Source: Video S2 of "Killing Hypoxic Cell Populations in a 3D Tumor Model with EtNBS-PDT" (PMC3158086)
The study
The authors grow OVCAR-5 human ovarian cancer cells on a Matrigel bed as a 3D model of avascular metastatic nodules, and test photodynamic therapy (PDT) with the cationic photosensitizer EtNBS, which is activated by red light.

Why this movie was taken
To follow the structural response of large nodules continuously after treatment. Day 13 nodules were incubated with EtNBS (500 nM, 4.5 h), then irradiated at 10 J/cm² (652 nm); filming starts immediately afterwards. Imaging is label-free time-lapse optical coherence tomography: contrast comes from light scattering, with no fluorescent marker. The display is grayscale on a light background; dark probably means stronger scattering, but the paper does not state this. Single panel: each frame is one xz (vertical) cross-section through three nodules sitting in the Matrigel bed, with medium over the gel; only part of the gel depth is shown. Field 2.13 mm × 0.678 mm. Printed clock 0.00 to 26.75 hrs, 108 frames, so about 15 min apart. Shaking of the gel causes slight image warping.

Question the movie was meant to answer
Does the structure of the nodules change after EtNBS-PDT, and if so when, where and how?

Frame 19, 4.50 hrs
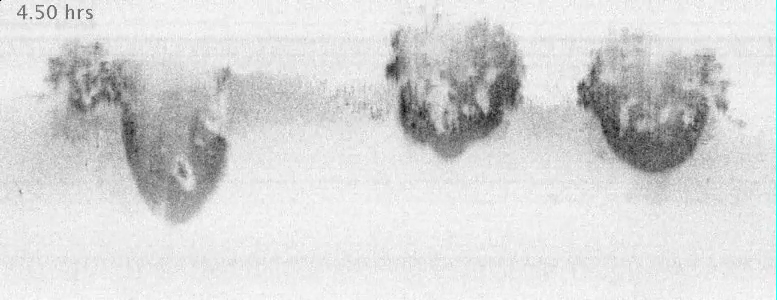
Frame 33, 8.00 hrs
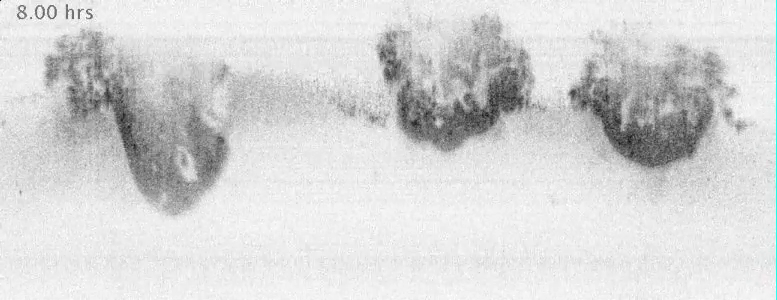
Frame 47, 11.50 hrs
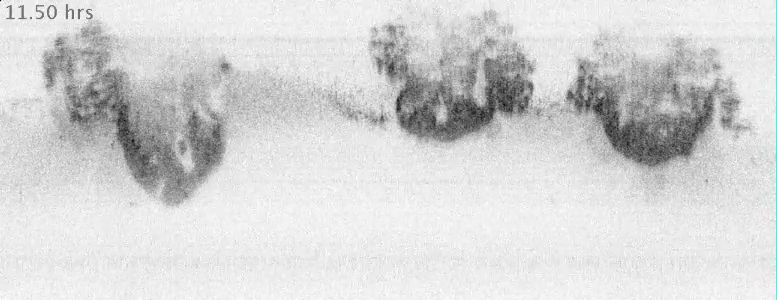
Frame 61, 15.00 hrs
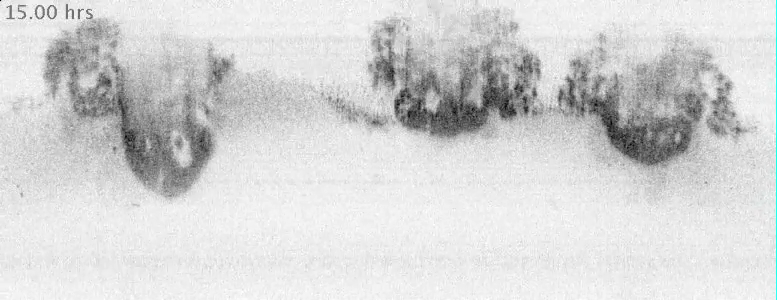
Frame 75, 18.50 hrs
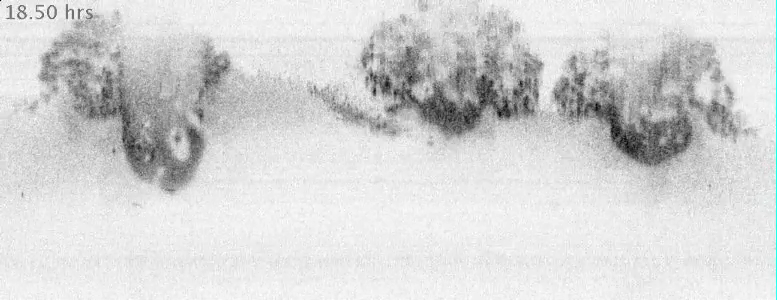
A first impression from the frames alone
The debris-marked gel surface sinks beside the nodule while the nodule base rises. Seen: speckled scatterers form a band on the gel next to the middle nodule. By eye the band lies progressively deeper near the nodule between about 7.5 and 20 h and extends toward its underside. The middle base has meanwhile risen since the start, so gel and nodule do not move together. By 23.5 h the loosened flank resting on this band reaches deeper than the bottom of the remaining dense cup. Inference: the gel next to the nodule may be locally softened or digested, for example by cathepsins released from photodamaged lysosomes, or may relax as nodule traction is lost. Compaction under settling cells, or band growth down an existing slope, are simpler alternatives.

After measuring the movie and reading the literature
Gel sinks near dying nodules, not only locally
After light treatment the gel surface beside the middle tumour nodule sinks by roughly 35 micrometres in 19 hours, but measured the same way the gel at the picture edges sinks almost as much, so a special local sinking, and its cause, are not shown.

The test that matters came out against a local sinking. Measured in the same way at every site, the gel left of the middle nodule had moved between -5.5 and +8.7 px by frame 76, and the gel at the picture edges +4.6 to +9.4 px; a near window exceeded all other sites in 1 of 15 comparisons, by less than 1 px. The controls that would settle the cause, an untreated or cell-free gel, a dish-bottom reference and neighbouring planes, do not exist in this paper's movies. Both picture edges also lie close to dying nodules, so none of the windows is truly remote.

What the first reader saw is nevertheless in the pixels. The lower edge of the debris-marked surface beside the middle nodule falls about 0.2 px per frame, about 35 um over 19 hours, at fixed columns. The bases of 3 of 3 nodules rise; the middle one goes from row 161 to 133 by frame 77 and then stays. So the opposite movements coincide only in the earlier part. From about frames 86-90 the loosened flank reaches 9-14 um below the dense cup at 2 of 3 thresholds.

The sinking is shared. By the end 12 of 12 surface windows are lower, and 6 of 7 dots embedded in the gel have sunk. Drift of stage or focus, or settling of the gel, is the simplest account of most of it. It is probably not one rigid movement: the hill between the left and middle nodules does not sink until after frame 76, and the dot under the left nodule does not sink. Some uneven deformation around the collapsing nodules is therefore likely, but its size is within the disagreement between measures.

Digestion is not supported. There is no clear local excess to explain, and one dot below the flank moves down about as far as the surface above it, which fits displaced gel better than erosion from the top. Weight of the settled flank remains possible: the centroid falls faster after frame 66, while the lower edge shows no clear step. Relaxation of strain stored during growth is a known kind of behaviour in other gels, but it is inference here.

The paper describes bursting, spilling and warping, and says nothing of the gel going down. Figure 6, the only figure of this experiment, shows the low flank at 24 h without comment; Figures 2, 5, 7 and S1 do not show the gel in depth. The nearest paper opened uses the same model and OCT but does not report gel movement in the passages read.

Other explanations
Pure rigid drift or focus (about 25%): for, nearly all sites sink; against, the hill and the dot under the left nodule do not follow, and 3 of 3 bases rise.
Local digestion by released cathepsins (about 5%): for, EtNBS sits mainly in lysosomes, reported to rupture with EtNBS-PDT; against, no clear local excess, and one dot below the flank sinks 8.8 px, about as the surface above it (6.9 px in 370-378, frames 70-100). Softening through the depth is not excluded.
Weight of settling cells (about 15%): for, the centroid falls faster after frame 66 in 346-370 (0.17-0.33 vs 0.07-0.13), and 370-378 ends lowest at 2 of 3 steps; against, the lower edge shows no clear step, and the later patterns include the flank itself.
Band growing or sliding down an existing slope (real in part): a notch existed at frame 9, and speckle moves 3-11 columns towards the nodule by frame 77; it cannot explain the fixed-column edge fall or the dot.
Out-of-plane slope drifting into the section (about 15%): not testable in one plane.
Optical depth shift by debris: unlikely, since the microscope is inverted.

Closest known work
Nearest opened: PMC4888651 (passages), same OVCAR5 nodules on Matrigel, OCT and PDT including EtNBS; measures nodule break-up and apoptotic bodies, no gel movement in the passages read.
PMC2645686 (passages): growing spheroids compress the surrounding agarose, seen with beads; growth, not death.
PMC7192581 (passages): matrix moves in and out as living spheroids contract and relax; collagen.
PMC11069407 (passages): collagen moves towards glioblastoma spheroids whether they shrink or swell; no killing.
PMC7854660 and PMC6411852 (abstracts only): matrix deformation followed by OCT; no PDT.
PMC4979493 (abstract only): cathepsin B after lysosome rupture; no gel.
Left as new: only an uneven gel movement around PDT-killed nodules on a gel bed, not separated from drift.

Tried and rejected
My first draft claimed a local excess of 11-25 um; it compared a lower edge near the nodule with other measures elsewhere. The same-measure test does not support it, so it is withdrawn. Also rejected: upper-edge half-maximum near the nodule, confused by haze; wide-patch correlation, which hit its search limit; an intensity dot follower that jumped between dots; back-tracking of the dot under the cup before frame 67, which locks onto the cup edge; pattern tracks at 362-375 after frame 77 (17-22 px), which include the landed flank; the left-edge centroid, which jumps late. The two dots at x about 754 have correlation down to 0.3-0.4. The surface right of the middle nodule is inconsistent: 2.5-4.7 px at 536-548 and 7.2-9.3 px at 520-530 by frame 76.

